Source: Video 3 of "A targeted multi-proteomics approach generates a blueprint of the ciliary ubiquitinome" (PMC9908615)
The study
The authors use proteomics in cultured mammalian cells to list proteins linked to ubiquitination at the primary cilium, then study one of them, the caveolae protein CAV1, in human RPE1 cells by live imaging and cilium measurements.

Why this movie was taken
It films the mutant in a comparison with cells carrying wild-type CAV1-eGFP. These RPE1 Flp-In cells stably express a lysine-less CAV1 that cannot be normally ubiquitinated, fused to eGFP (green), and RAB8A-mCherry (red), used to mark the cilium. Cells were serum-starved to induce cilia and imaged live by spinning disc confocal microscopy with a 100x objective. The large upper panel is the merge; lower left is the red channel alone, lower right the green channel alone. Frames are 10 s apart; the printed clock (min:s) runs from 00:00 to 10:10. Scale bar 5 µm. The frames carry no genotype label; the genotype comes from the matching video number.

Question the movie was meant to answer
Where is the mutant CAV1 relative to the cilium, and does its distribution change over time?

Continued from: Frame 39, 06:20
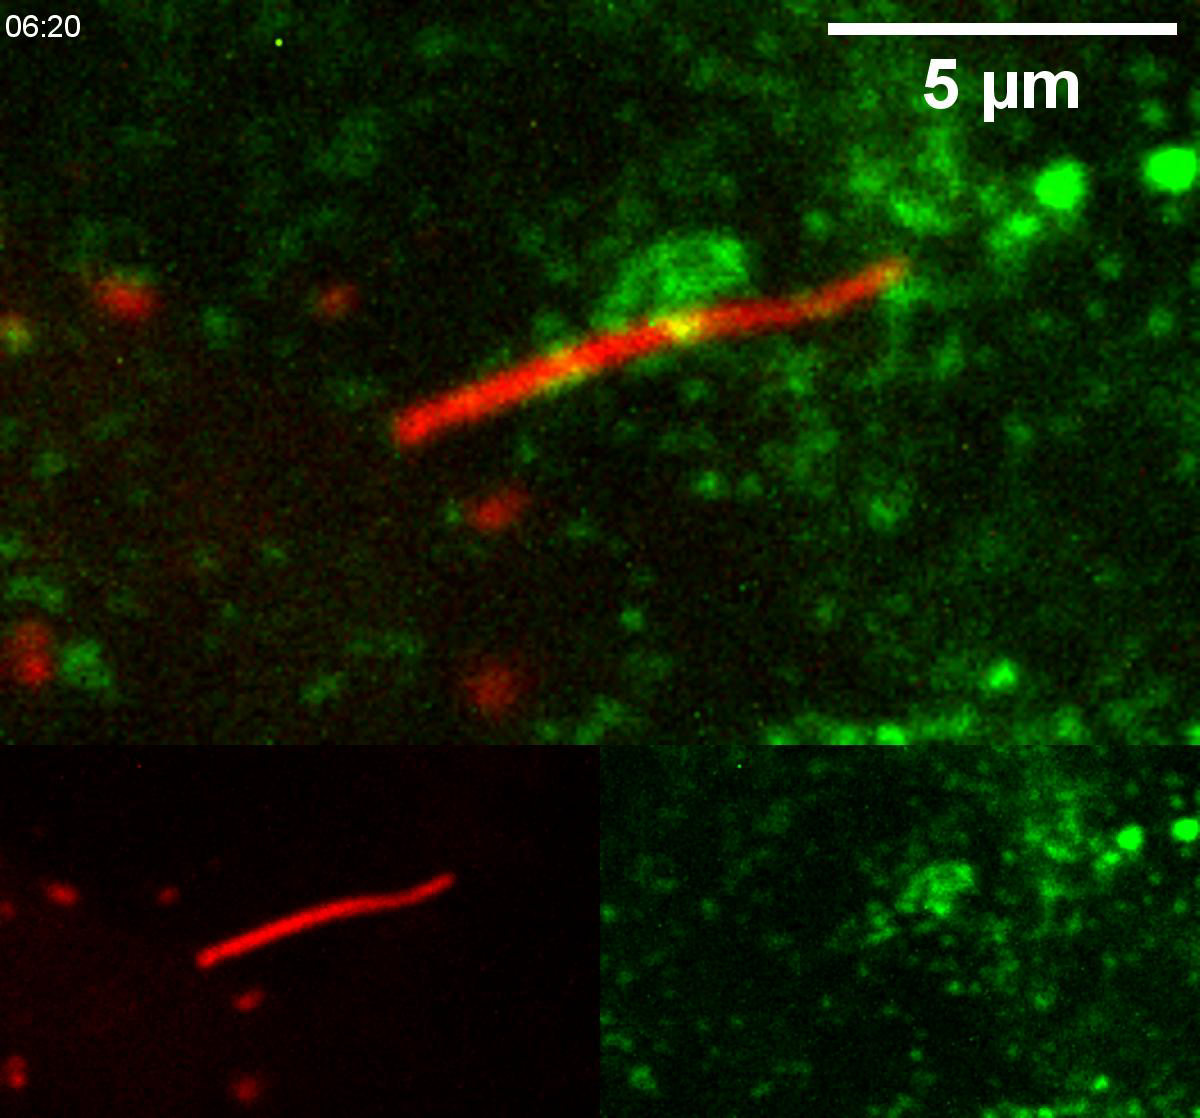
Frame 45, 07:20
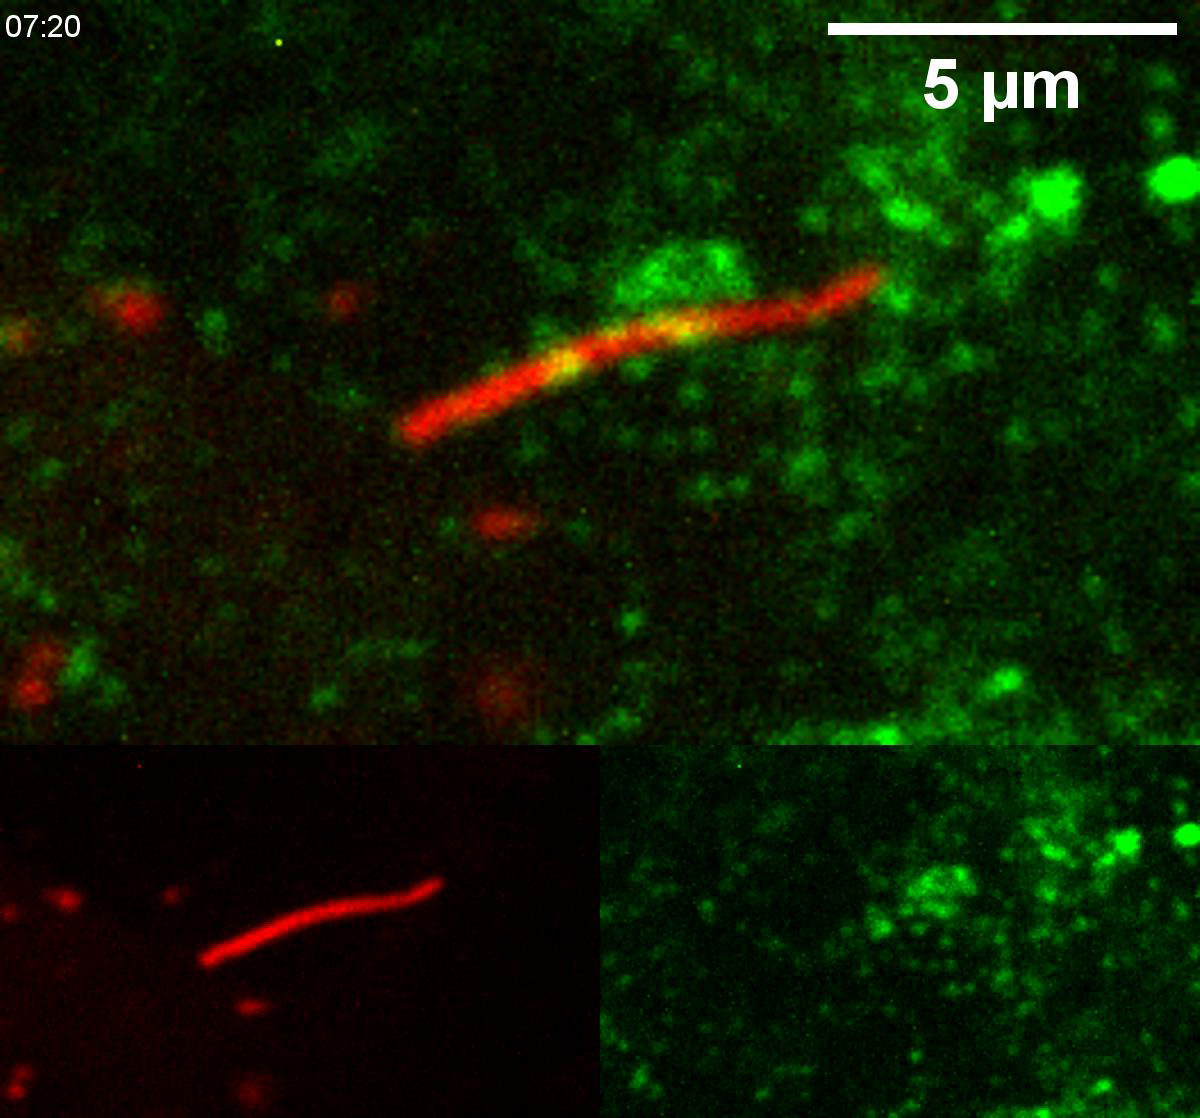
The cilium loses about 0.4 µm of visible shaft at the end nearer the bright CAV1 bodies, falling from about 7.65 to 7.25 µm in a single step between 06:50 and 07:00. The opposite end and the bend hold position, so this is not the lengthwise sliding seen earlier. The missing piece carried as much RAB8A as the shaft behind it, so it did not simply fade away. CAV1 overlapped it, yet CAV1 at that spot stays just as strong after the piece has gone. That CAV1 therefore probably lies in neighbouring membrane, not in the cilium.

The end may have tilted out of the focal plane, or it may have truly shortened. In other work, cilia can release vesicles of 350-500 nm (PMC9438925), about the size lost here, but I see no detached RAB8A fragment, and which end is the tip remains unproven.

The CAV1 patch stays against the mid-shaft with only internal rearrangement, while a small CAV1 spot sharpens along the shaft beside it. Most RAB8A carriers hover, and the one below the other ciliary end still does not dock. Two RAB8A bodies beside the paired CAV1 spot move apart to about 0.9 µm by 07:00, then come back together by 07:20, one staying against the CAV1 throughout.

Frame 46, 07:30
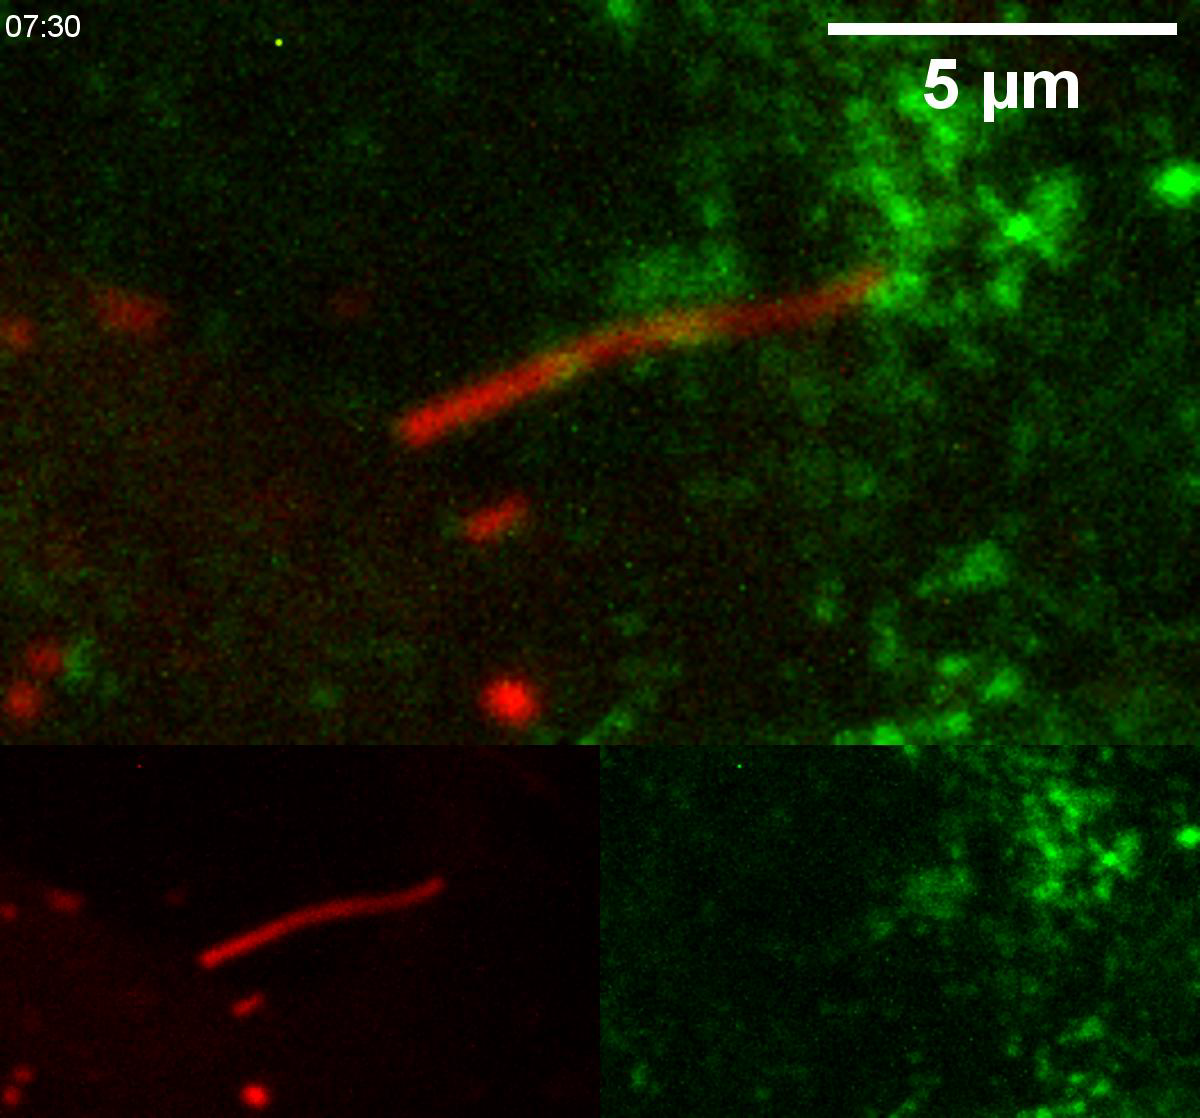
The cell has probably shifted in depth relative to the focal plane, so this step mostly shows how its membranes are layered rather than CAV1 being redistributed. Within 10 s the mutant CAV1 patch and many puncta beside the shaft fade together, while CAV1 near the cilium's far end resolves into a branched cluster and a RAB8A body well below the shaft sharpens. Simultaneous trafficking of so many membranes is unlikely. The lost puncta may be caveolae on one surface sheet. The faint RAB8A haze on the side away from the bright CAV1 bodies would fit more cytoplasm in view.

The patch and shaft dim together, so they probably lie at similar depth. The nearer bright CAV1 body loses its compact peak and now looks like part of the cluster, weakening my reading of it as a single endosome or aggregate. The cilium keeps its position and outline, and its lost end does not reappear, which leaves tilt versus shortening unresolved. The undocked RAB8A carrier elongates but stays in place.

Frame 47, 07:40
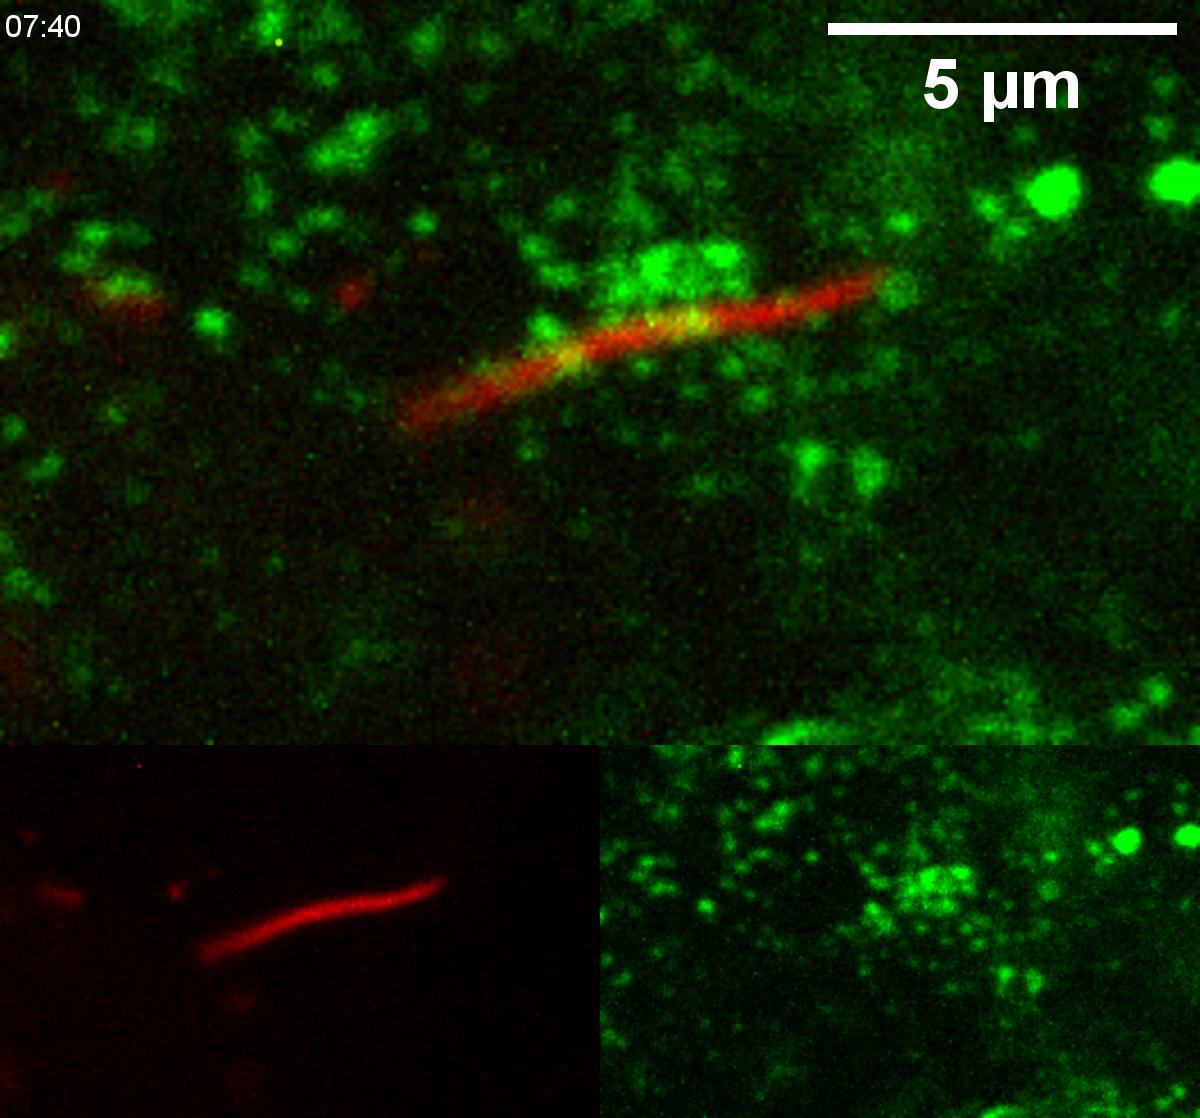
The cell's depth relative to the focal plane shifts the other way within 10 s and overshoots its earlier level, bringing in a layer rich in mutant CAV1 rather than creating one. Puncta appear together around the shaft, many of them not visible at 07:20, and the CAV1 patch is again bright in its old place, now resolved into packed round spots, as clustered caveolae or vesicles would be. The nearer bright CAV1 body is compact again where it sat before, so the branched cluster was probably membrane at another depth, and I withdraw my doubt about a single body.

The cilium appears tilted through these layers. Its end near the bright bodies strengthens, while the opposite end dims along with the RAB8A carrier and the large RAB8A body below, and the cytoplasmic haze disappears. That slightly favours the dimmed end as the base, though without proof. The lost stretch does not return even with its neighbouring shaft brighter, which modestly favours true shortening over tilt. CAV1 still does not fill the cilium.

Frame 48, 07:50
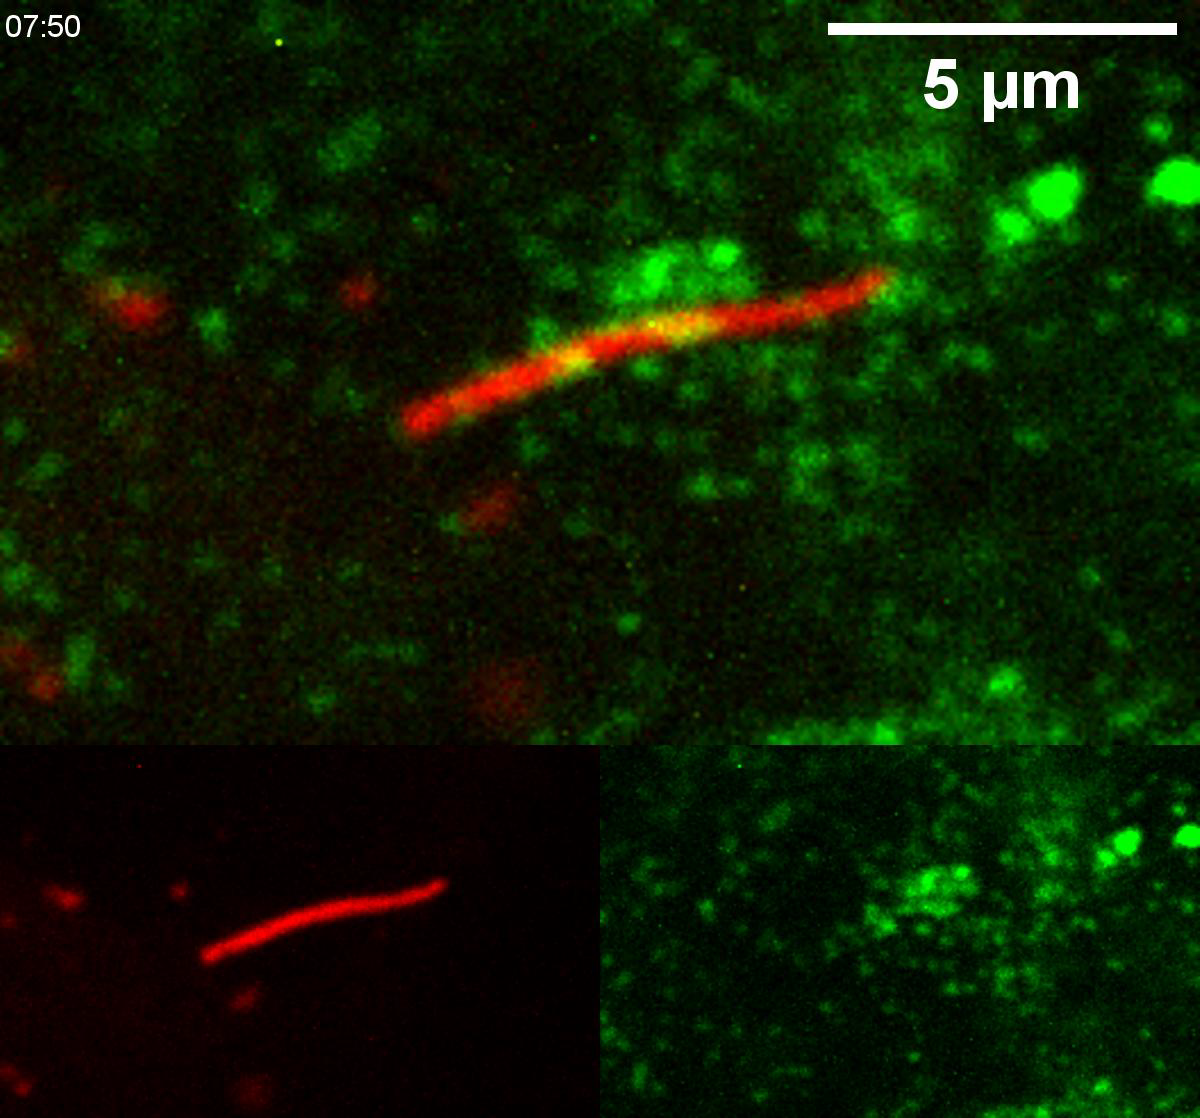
The cell settles at an intermediate depth relative to the focal plane, so nearly the whole cilium is now sharp. The end that had dimmed brightens again along with the RAB8A carrier and the larger RAB8A body below it, while many mutant CAV1 puncta on that side fade together. This fits RAB8A endosomes or carriers lying in a different layer from the CAV1-rich sheet, probably surface caveolae. With both ciliary ends clear at once, the tilt must be shallow, so my depth-based hint about which end is the base is weaker.

The end nearer the bright CAV1 bodies regains at most about 0.1 µm of the lost 0.4 µm, which further favours true shortening.

CAV1 still does not fill the in-focus shaft. Its patch keeps the same internal spots, and two short overlaps persist at the same places on the shaft despite the depth changes, suggesting closely apposed membrane, perhaps a ciliary pocket, though local CAV1 within the cilium is not excluded.

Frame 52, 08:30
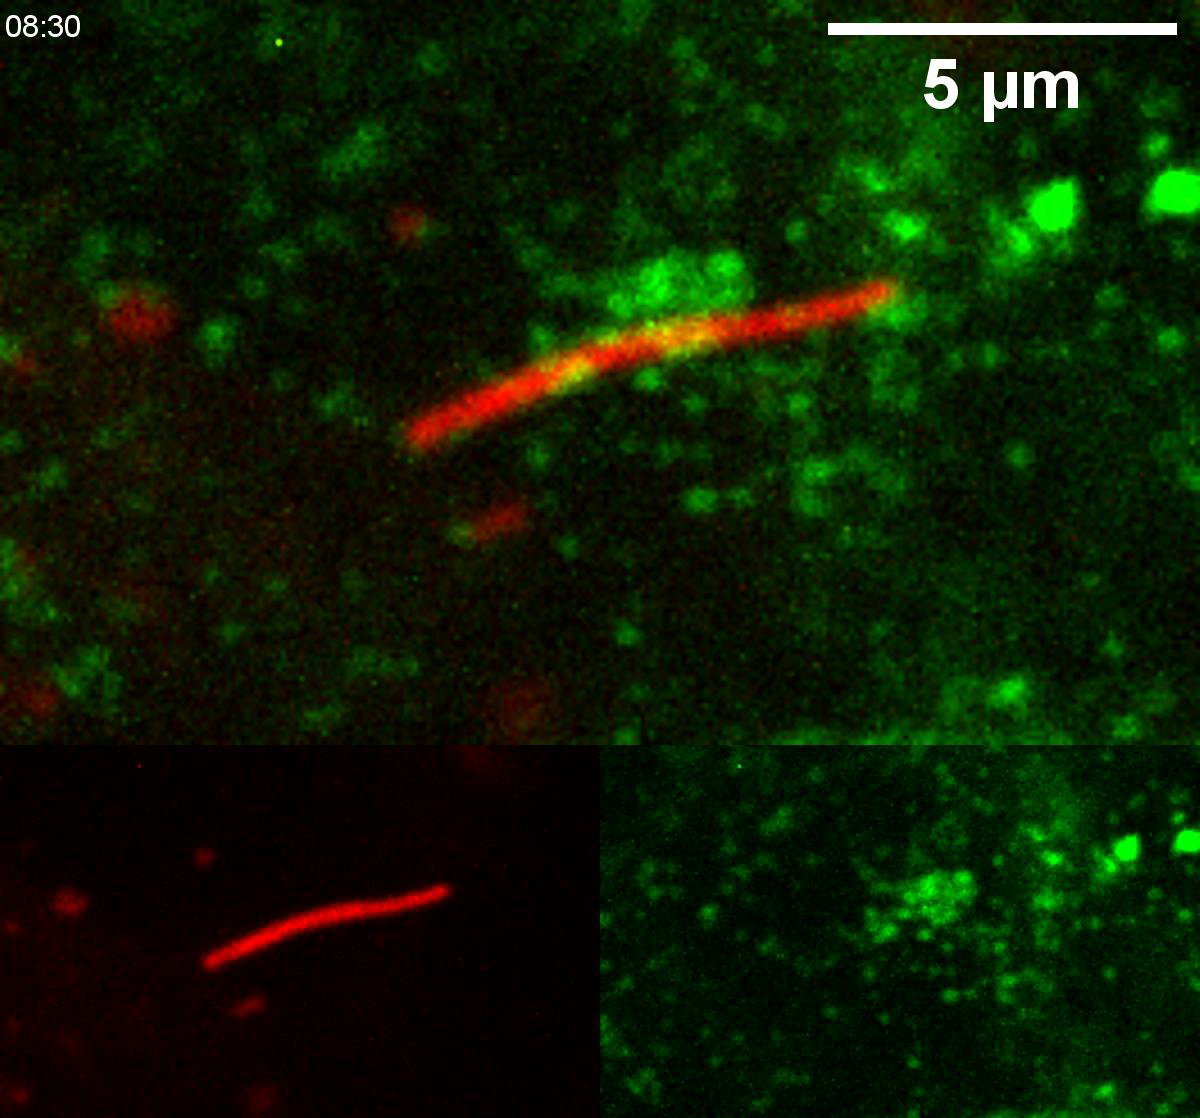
Mutant CAV1 and the cilium hold a stable arrangement over these 40 s while RAB8A membranes stay mobile around them. The shaft, CAV1 patch and many puncta shift together by about 0.2 µm, so this is whole-cell or stage drift and says nothing about attachment. The patch keeps its packed spots and the two overlaps stay at the same points on the shaft, as lasting membrane apposition would. CAV1 still does not fill the cilium, and the lost stretch does not regrow, which further supports true shortening.

The RAB8A body above the ciliary end retreats from about 2 to 3 µm, mostly between 08:00 and 08:20, then slows. Its average pace, about 0.06 µm/s, is slower than the earlier jumps and could reflect brief motor pulls or movement with other membranes. The body below that end shortens, swings away from a nearly stationary CAV1 spot, then elongates and touches it again, about 1.6 µm from the cilium. That fits a loosely tethered endosome making repeated contacts, without docking or visible cargo exchange.

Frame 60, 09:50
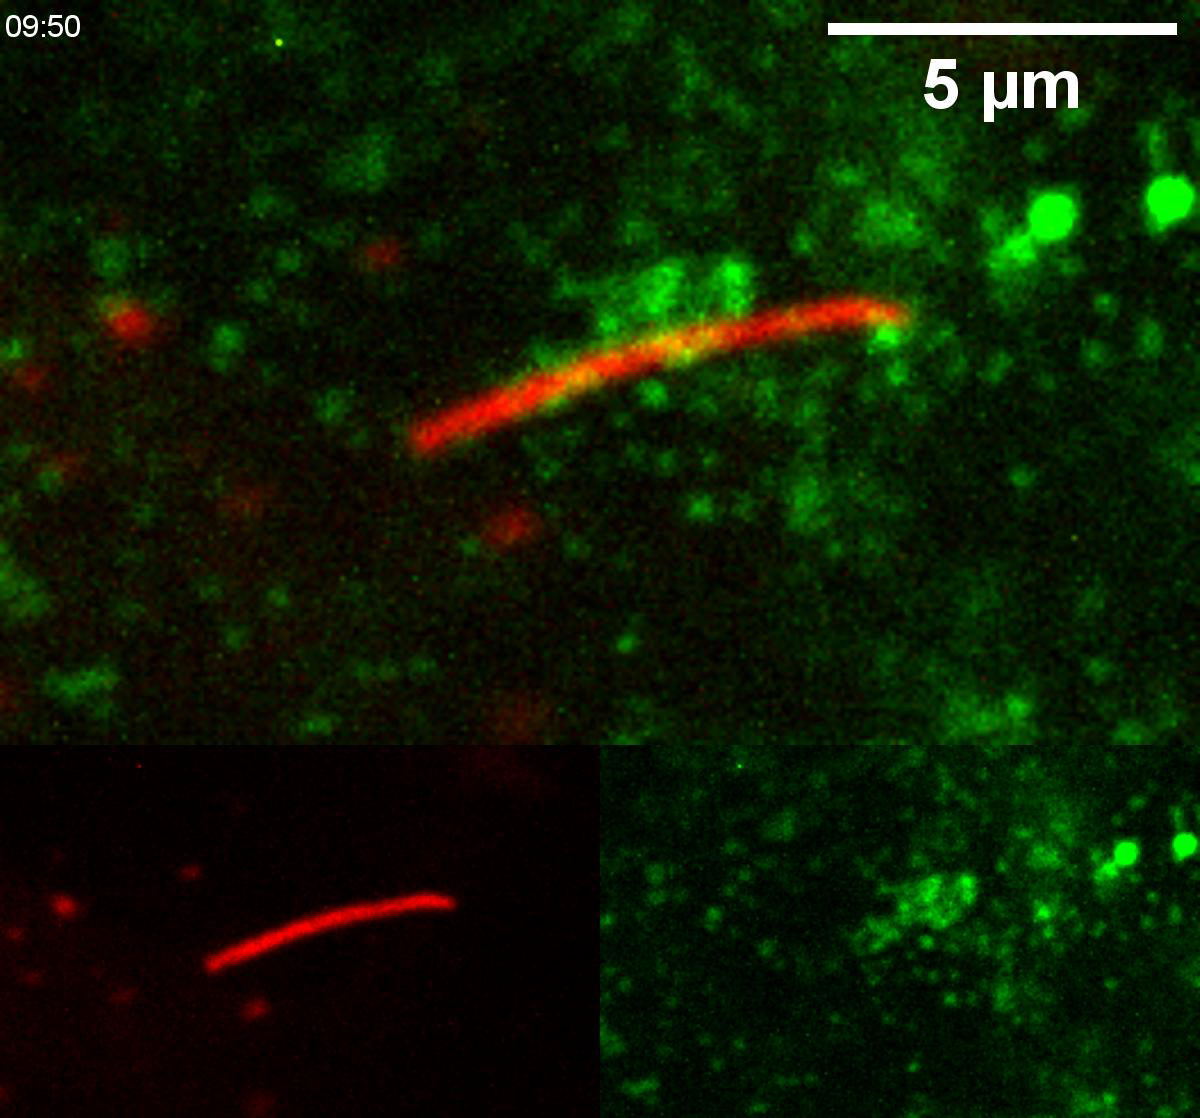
The cilium bends at the end nearer the bright CAV1 bodies. After allowing for a general drift of about 0.15 µm, that end flattens by 09:10, then curls about 0.25 µm toward a CAV1 spot beneath it by 09:40, while the opposite end and mid-shaft hold position. A flexing free tip, anchored at the other end, would fit, though this is not proof of base and tip. Visible length hardly changes, so the lost stretch still has not clearly regrown. The CAV1 spot stays in contact and shifts the same way, perhaps as membrane loosely joined to the tip.

The mutant CAV1 patch keeps its stretch of shaft but opens into two groups with a gap, probably local rearrangement or a slight depth change. CAV1 still does not fill the cilium.

The RAB8A body below the other end rounds up and separates again from its CAV1 spot, staying about 1.8 µm away. The one above only wanders at about 3 µm, so its retreat has stopped and neither docks.

